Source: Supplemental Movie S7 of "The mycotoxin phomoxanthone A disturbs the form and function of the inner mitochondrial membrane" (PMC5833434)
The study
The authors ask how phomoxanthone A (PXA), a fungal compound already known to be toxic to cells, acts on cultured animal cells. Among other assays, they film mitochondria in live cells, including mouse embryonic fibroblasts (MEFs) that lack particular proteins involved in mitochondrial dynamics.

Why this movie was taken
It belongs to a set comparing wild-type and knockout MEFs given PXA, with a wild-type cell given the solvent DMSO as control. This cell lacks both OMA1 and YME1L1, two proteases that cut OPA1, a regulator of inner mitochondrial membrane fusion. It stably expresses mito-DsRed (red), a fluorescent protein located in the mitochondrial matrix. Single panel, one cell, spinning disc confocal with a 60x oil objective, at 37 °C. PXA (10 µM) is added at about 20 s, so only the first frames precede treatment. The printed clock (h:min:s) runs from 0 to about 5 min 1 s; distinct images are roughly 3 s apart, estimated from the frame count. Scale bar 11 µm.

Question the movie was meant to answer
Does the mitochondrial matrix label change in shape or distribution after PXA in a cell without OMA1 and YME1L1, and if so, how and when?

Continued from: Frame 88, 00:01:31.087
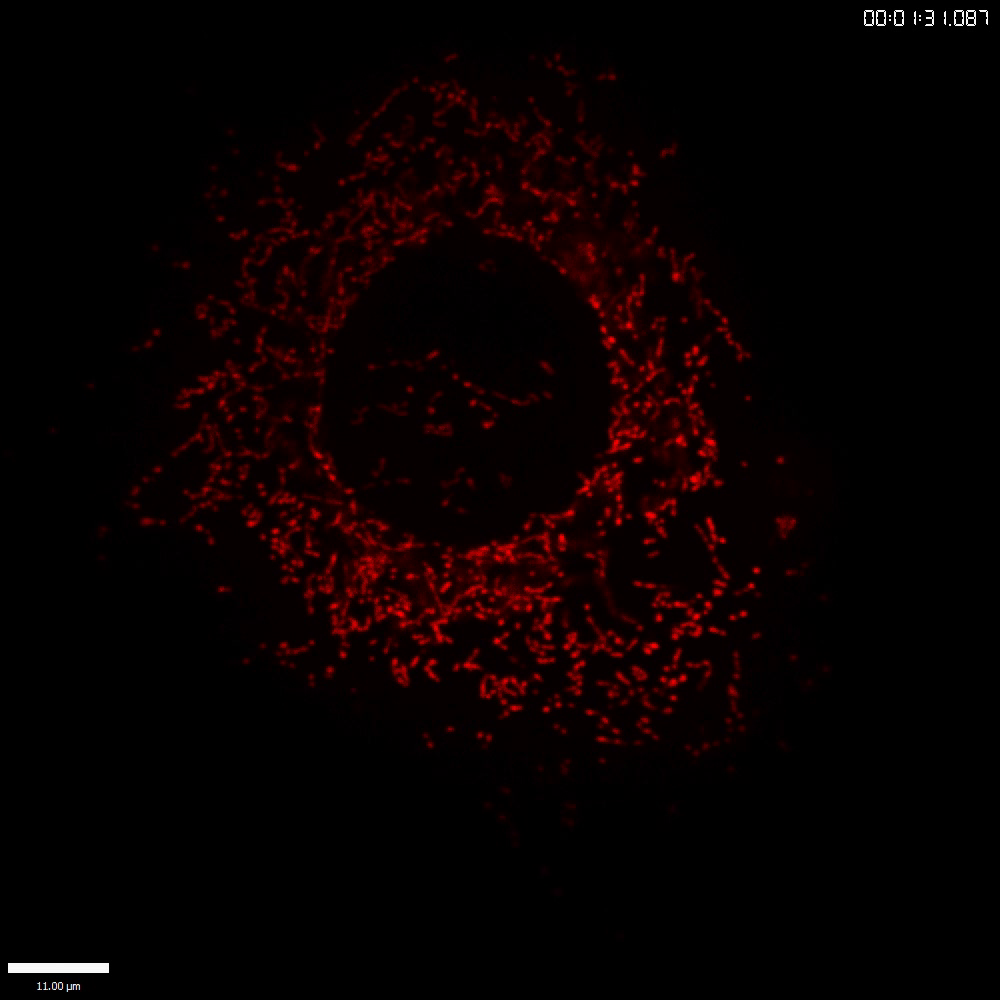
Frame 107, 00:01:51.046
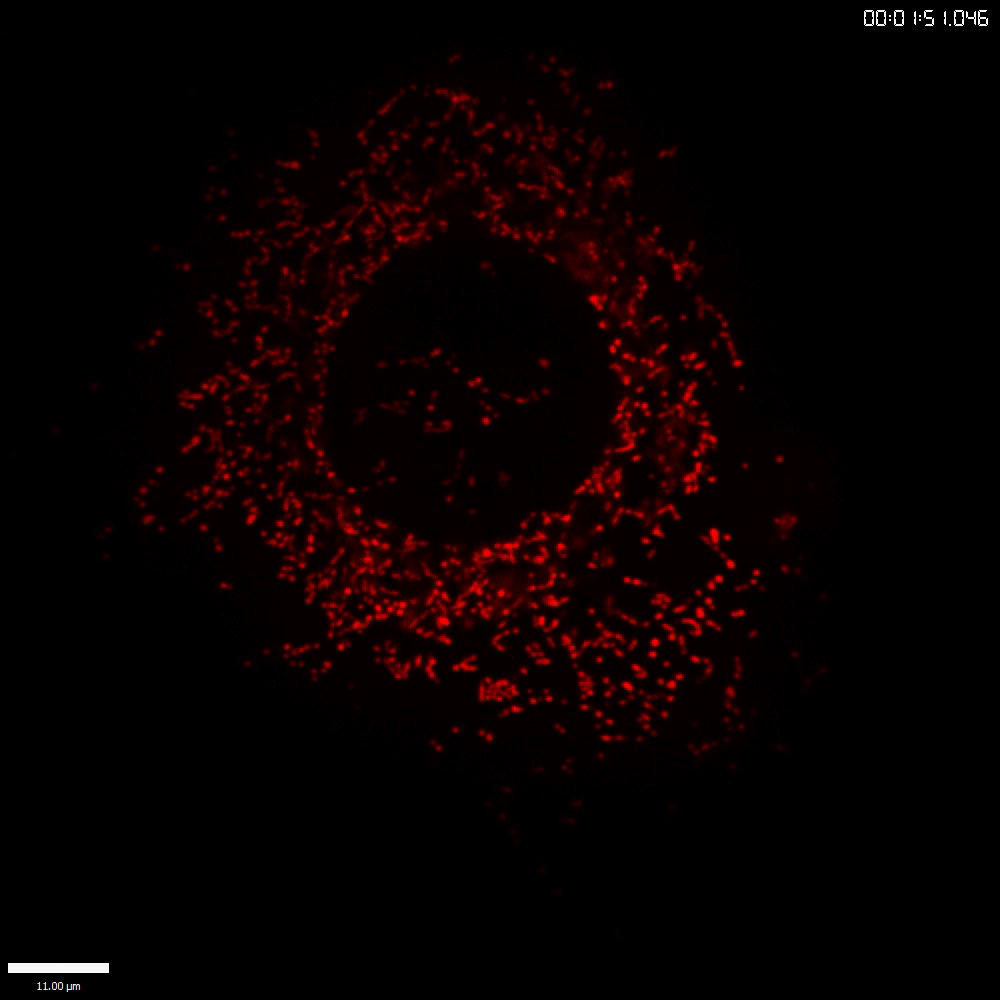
The mitochondria are moving from constriction to rounding, as the matrix gathers into compact, more separate beads about 90 s after the nominal PXA addition. Many short rods in the crowded region below the nucleus and around the pocket shorten into dots over these 20 s. The rod bordering the pocket becomes a few beads, one of them much larger than the rest, and the beaded part of the longest chain over the nucleus loses its faint links while its dots stay near their old path. Smooth segments along the opposite nuclear rim also become beaded. The curved tubule on the pocket's nuclear side is still smooth at 101 s, then shortens and loses its even outline by 111 s.

Rounding in place suggests that matrix is withdrawing from the narrowed stretches, with membrane tension probably favouring spheres. Long OPA1, if retained as expected, is not keeping the matrix tubular. In other cells, inner-membrane fusion also needs membrane potential, so lost potential could prevent repair, but mito-DsRed cannot test this. Some short rods and curved segments persist, and the beads have not generally ballooned.

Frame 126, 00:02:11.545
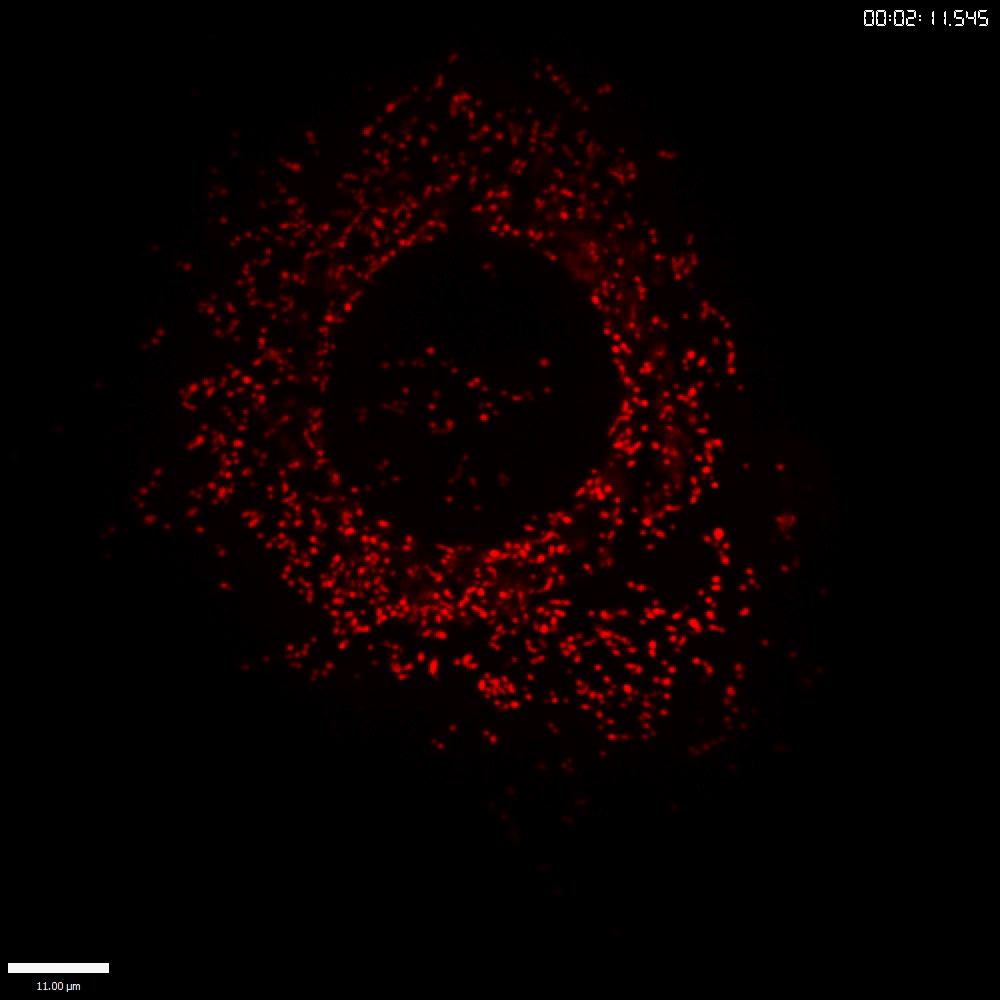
Most of the matrix has now collected into compact, rounded bodies about 110 s after the nominal PXA addition, extending the rounding across the cell. Short rods that remained in the crowded region below the nucleus and toward the upper periphery have largely become dots, and the curved segment on the outer flank now reads as beads. The beads grow brighter while their typical apparent width stays near 0.67 µm and the cell's total signal hardly changes, which fits matrix draining from narrowed stretches into them rather than swelling. The large bead at the pocket's edge keeps its size too.

The bright dots stay sharply defined without a rise in diffuse signal, so mito-DsRed appears to remain inside the matrix, arguing against widespread inner-membrane rupture. Over the nucleus, the dots barely move and a small curl shortens in place, so rounding does not require the pieces to be transported apart. Falling ATP could also limit motors, but this stretch is too short to show that motility has stopped. Some short rods persist, so rounding is still incomplete.

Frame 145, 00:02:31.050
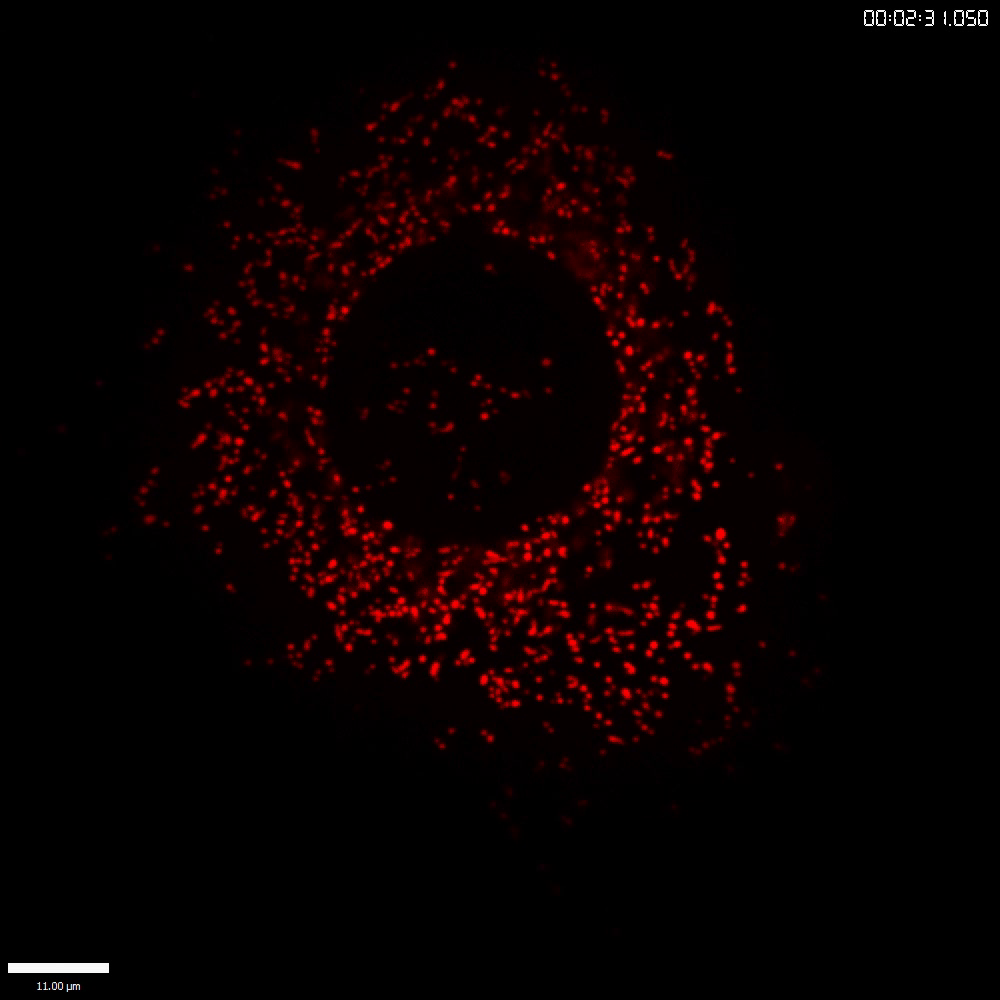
The mitochondria have largely settled into the fragmented state about 130 s after the nominal PXA addition, and the remaining change is slow rounding and separation. Around the nuclear rim and in the crowded region below it, closely packed dots and short segments give way to more distinct beads with clearer gaps, though the typical bead is no wider than before. The small curl over the nucleus shortens as its signal gathers at one end, but its two ends stay joined. Matrix draining from the last narrow links could explain this, although beads shifting through the optical section would also open gaps.

Beads in the crowded region still change position while those over the nucleus barely move, so the cytoplasm is not frozen. This weakens the idea of a general motility arrest, but passive flow could move beads without motors. Long, smooth tubules do not re-form, so any fusion is not restoring the network on this timescale. Some short rods persist, and mito-DsRed remains confined to sharp bodies without general ballooning.

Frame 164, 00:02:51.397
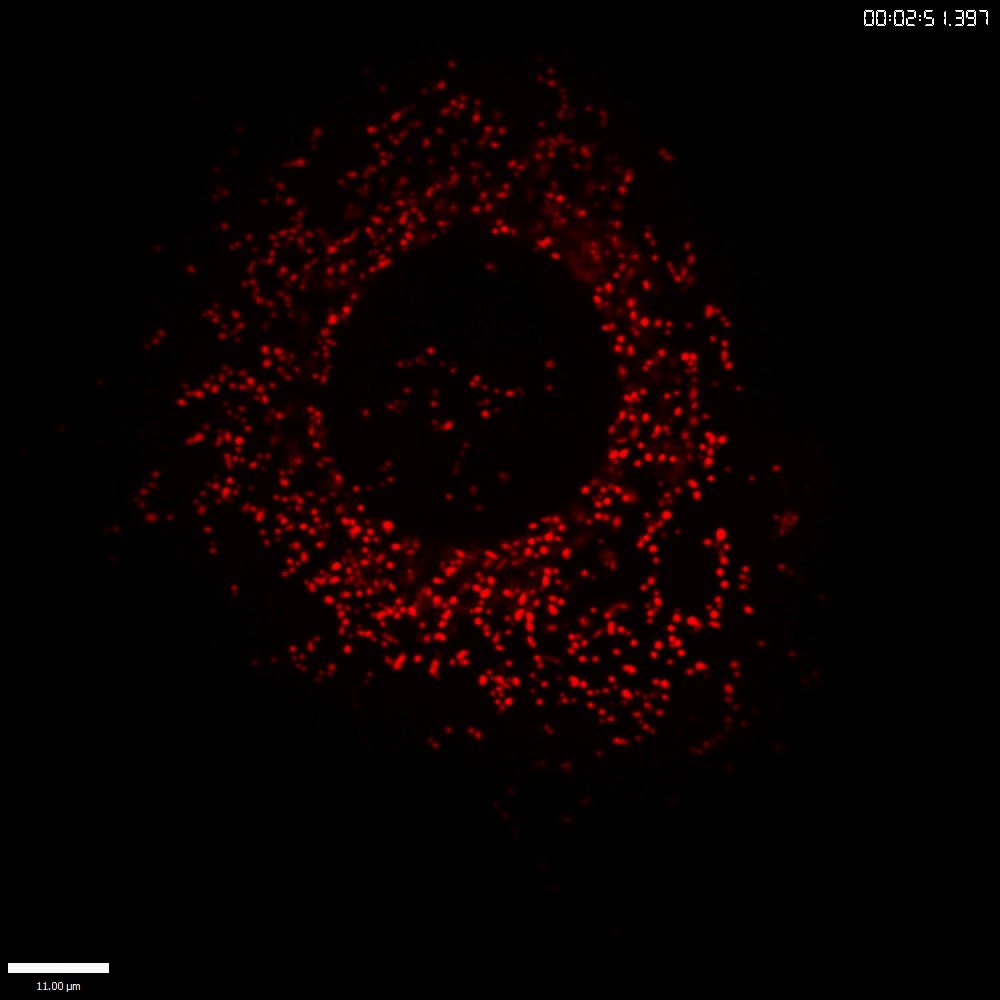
The mitochondria remain fragmented about 150 s after the nominal PXA addition, with rounding nearly complete and rearrangement now the main visible change. Around the pocket, beads shift into a curved row along its nuclear side, while the older row on the outer side persists. They may be riding cytoplasmic flow or microtubules, or entering the section together. Rows that stay aligned could reflect outer membrane still joining the beads or a shared cytoskeletal track; mito-DsRed cannot distinguish these.

Most dots over the nucleus hold their positions. A faint thin segment there, about 3 µm long, already has one rounded end and a narrowed stretch behind it, so it is constricting late rather than being spared. Below the pocket, a short curved mitochondrion stays smooth and continuous, so a few do resist. Beads briefly look elongated near 165 s, but the whole-field smear is gone by 171 s, so it is not re-fusion. Tubules do not recover, and the matrix signal stays in compact bodies without general swelling or release.

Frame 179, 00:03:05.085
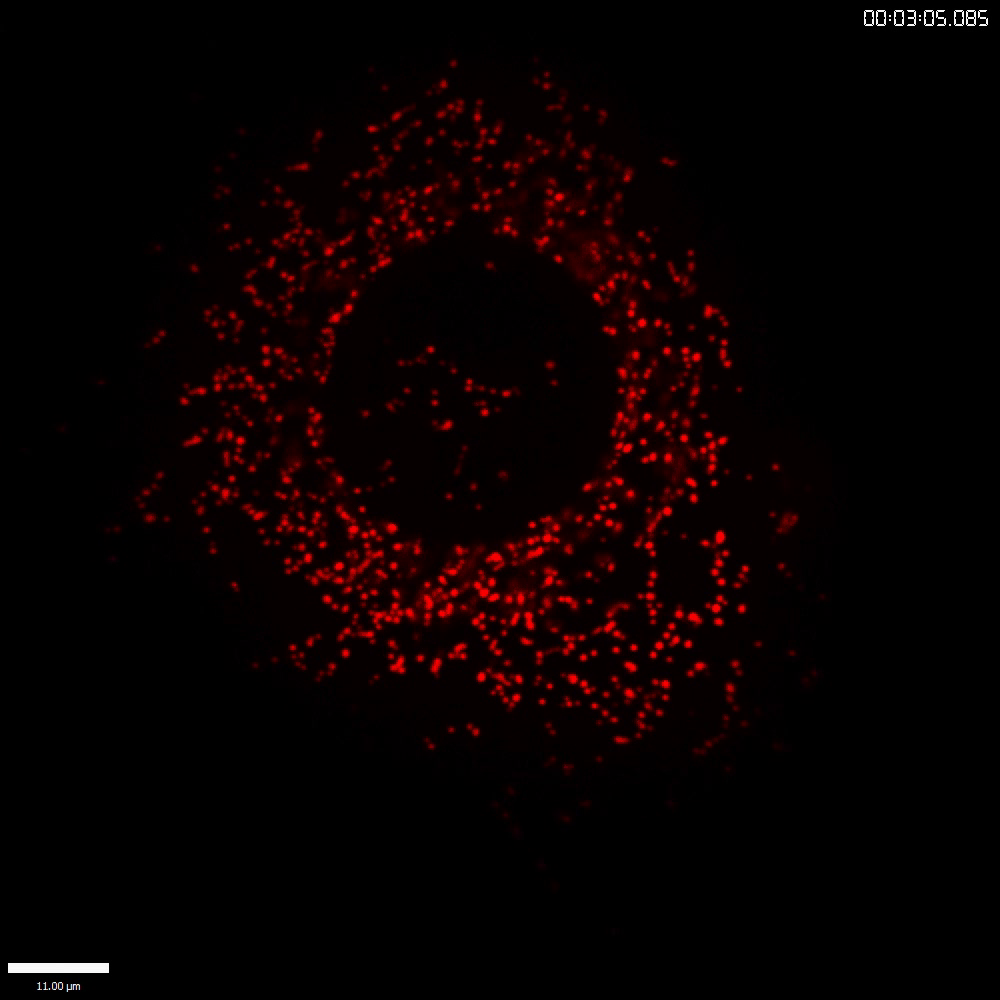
The mitochondria stay fragmented about 165 s after the nominal PXA addition, with no further step in matrix shape, so this looks like a plateau. Beads in the crowded region below the nucleus and along the adjoining rim keep shifting by small amounts, while most dots over the nucleus and the partly joined curl hold still. Two beads there are exceptions, slowly approaching one another, and the thin segment shortens a little. Mitochondria below the nucleus give a slightly hazier signal, probably because beads have moved above or below the section. Sharp beads remain among them and the nucleus stays dark, so this is poor evidence for matrix release.

Around the pocket, the nuclear-side row straightens and beads along the lower border spread apart, while the outer row stays aligned. Some beads therefore move separately, although others may remain tethered. Tubules still do not re-form: either fusion is blocked, or encounters between beads are too rare over 14 s to show it. General swelling remains absent.

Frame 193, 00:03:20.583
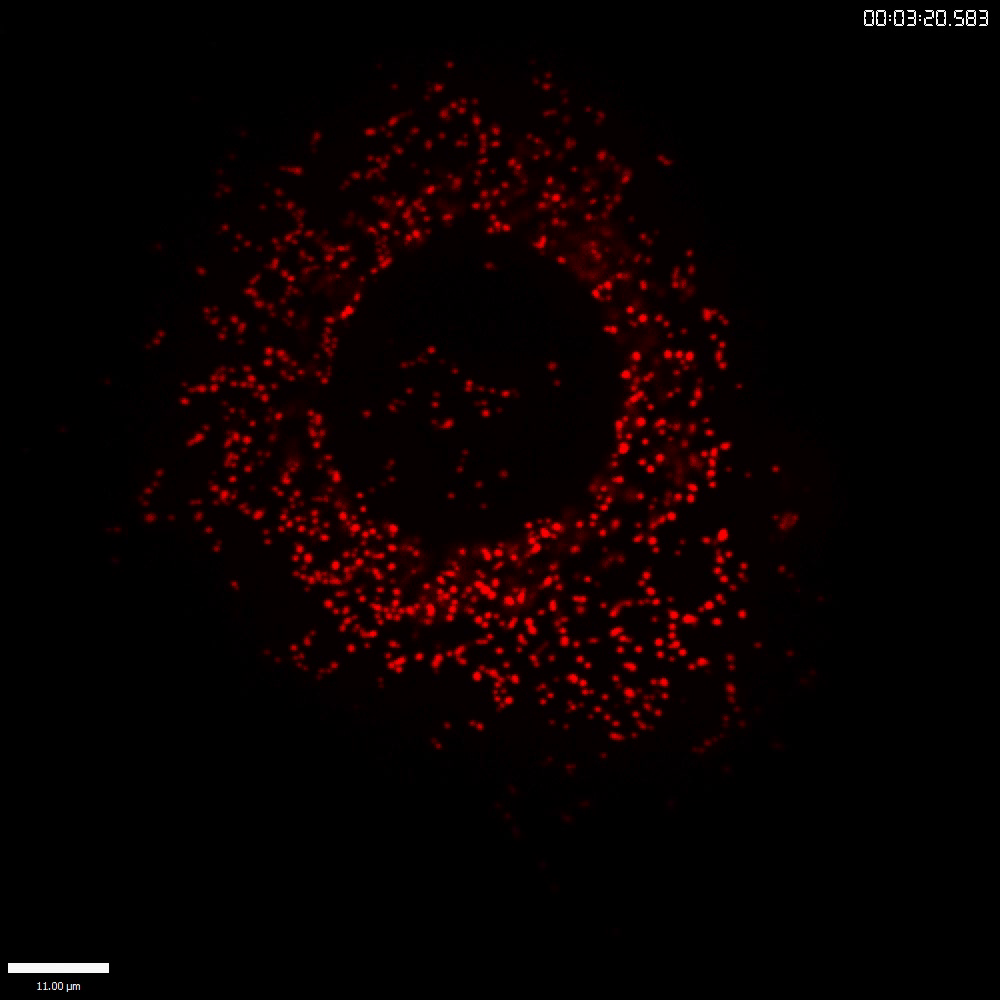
The mitochondria remain in the fragmented plateau about 180 s after the nominal PXA addition, but a late mitochondrion changes abruptly. The thin segment over the nucleus, already narrowed between its ends, contracts from about 2.7 to 1.9 µm between 191 and 195 s, and one end brightens as it does so. Its matrix has probably retracted into that end, leaving two beads with a faint bridge rather than fully separate pieces. Remodelling can thus still occur minutes after most of the population has responded, perhaps because this mitochondrion held its inner-membrane state longer; a tilt out of the section could mimic part of the shortening.

On the nuclear side of the pocket, the straight row bends and breaks into scattered beads, while the outer row bends but keeps its order. The first row's beads therefore were probably not rigidly tethered, although flexible outer-membrane links remain possible. Beads along the adjoining nuclear rim look more distinct without widening, consistent with better focus or separation. The curl stays partly joined, tubules do not re-form, and mito-DsRed remains in compact bodies.

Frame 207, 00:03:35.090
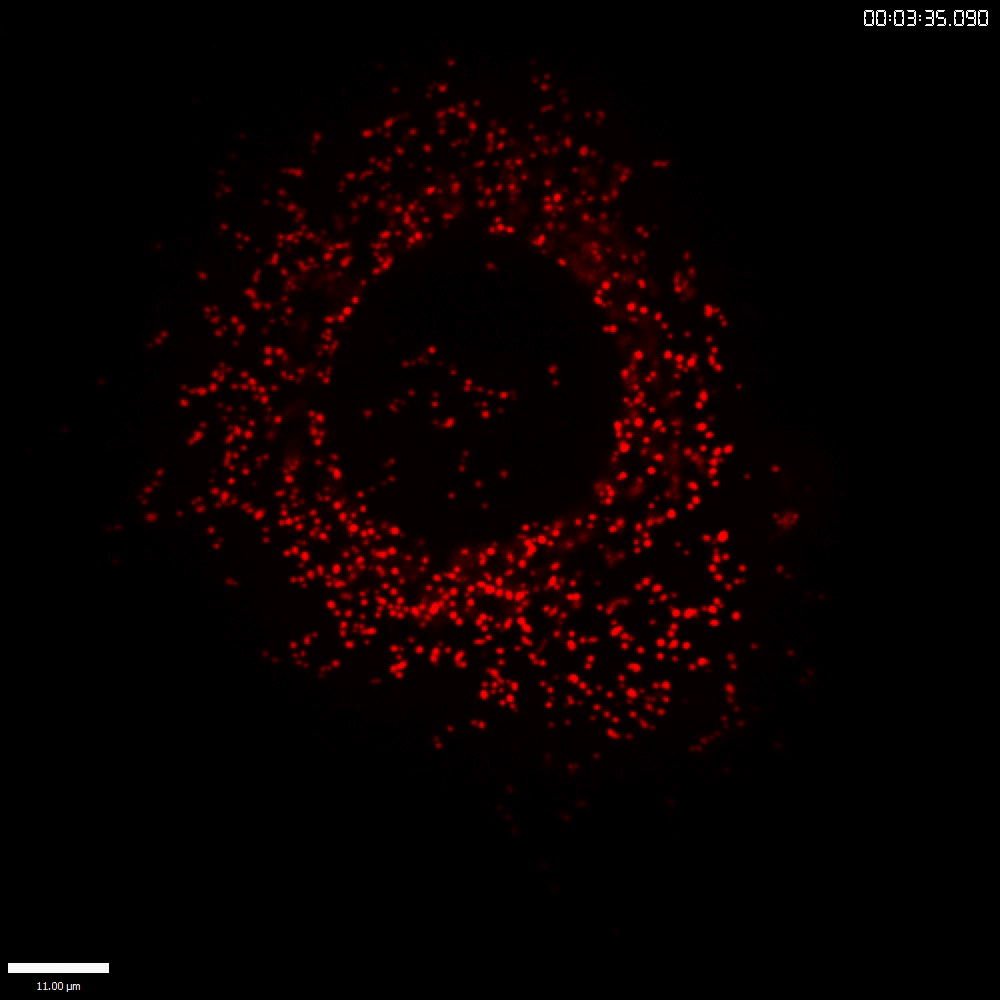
The mitochondria remain in the fragmented plateau about 195 s after the nominal PXA addition, and what changes is mainly the arrangement of the beads. A short chain that ran outward above the nucleus loses its alignment, and beads beside the pocket and along the adjoining nuclear rim shift separately by about a bead's width or two. Many pieces are thus free to move independently, although flexible outer-membrane links or movement through the section could account for some changes in spacing.

Most dots over the nucleus, including the recently contracted segment and the partly joined curl, move very little, though two beads there close from about 2 to 1.5 µm apart. The others may be confined in the thin cytoplasm between nucleus and plasma membrane, so their stillness need not reflect PXA. The segment stays short, which makes a momentary tilt a less likely explanation. Close neighbours do not visibly merge into tubules, consistent with impaired fusion but not proof of it. The mito-DsRed signal still sits in compact bodies, without general ballooning or release.

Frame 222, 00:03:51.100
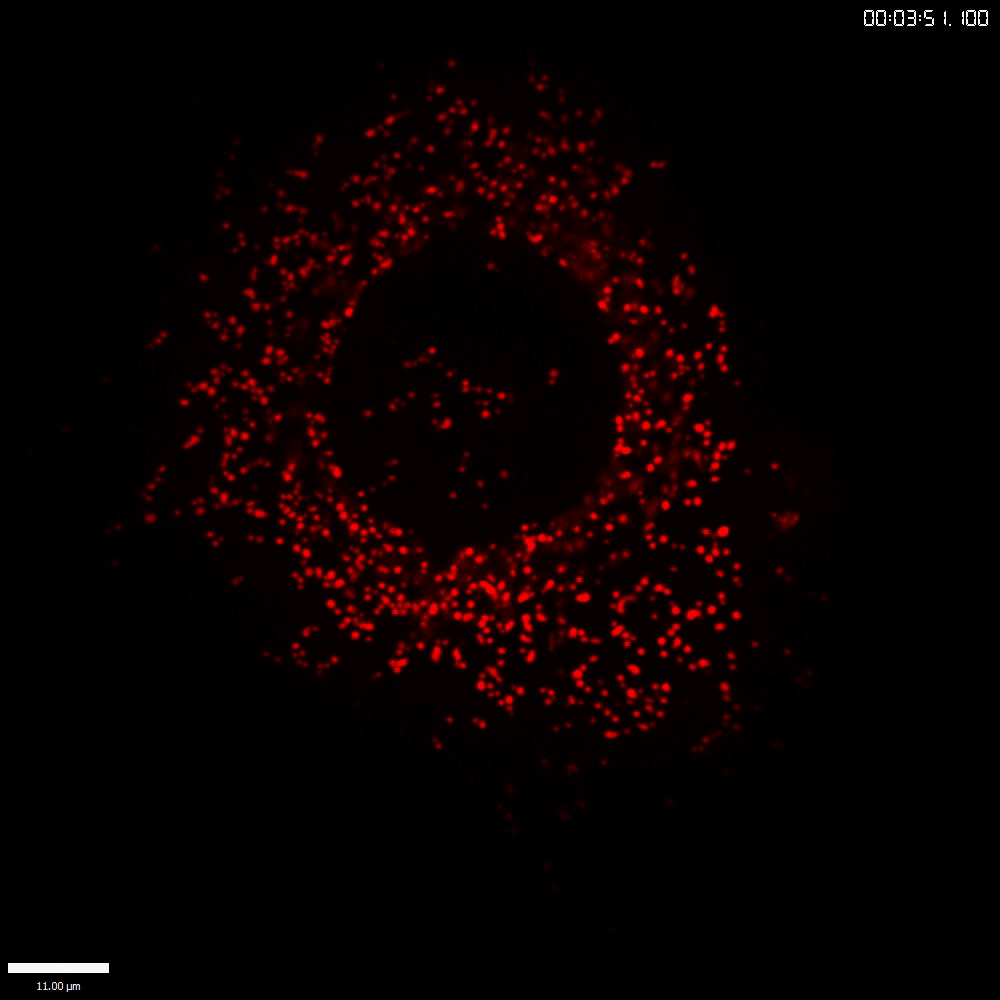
The mitochondria stay in the fragmented plateau about 210 s after the nominal PXA addition, and most of the change is beads being repositioned. On the outer side of the pocket, the row that had kept its order since the tubule there fragmented now folds up: its beads bunch at one end by about 225 s and leave a gap. They were therefore not held on a rigid track, although flexible outer-membrane links remain possible. On the nuclear rim facing the pocket, a small cluster of beads disperses and leaves a faint, hazy stretch. Some have probably moved out of the section, so the haze is weak evidence for lost matrix content.

The short curved mitochondrion below the pocket shortens and brightens but stays in one piece, a lasting exception to the rounding. In the crowded region, some beads look paired or elongated, but neighbours lying too close to resolve would look the same, so this is not evidence of re-fusion. Two beads over the nucleus draw to within about 1 µm, while the other dots and the joined curl hold still. With no tubules returning and no general ballooning, the matrix appears to have reached a stable fragmented form.

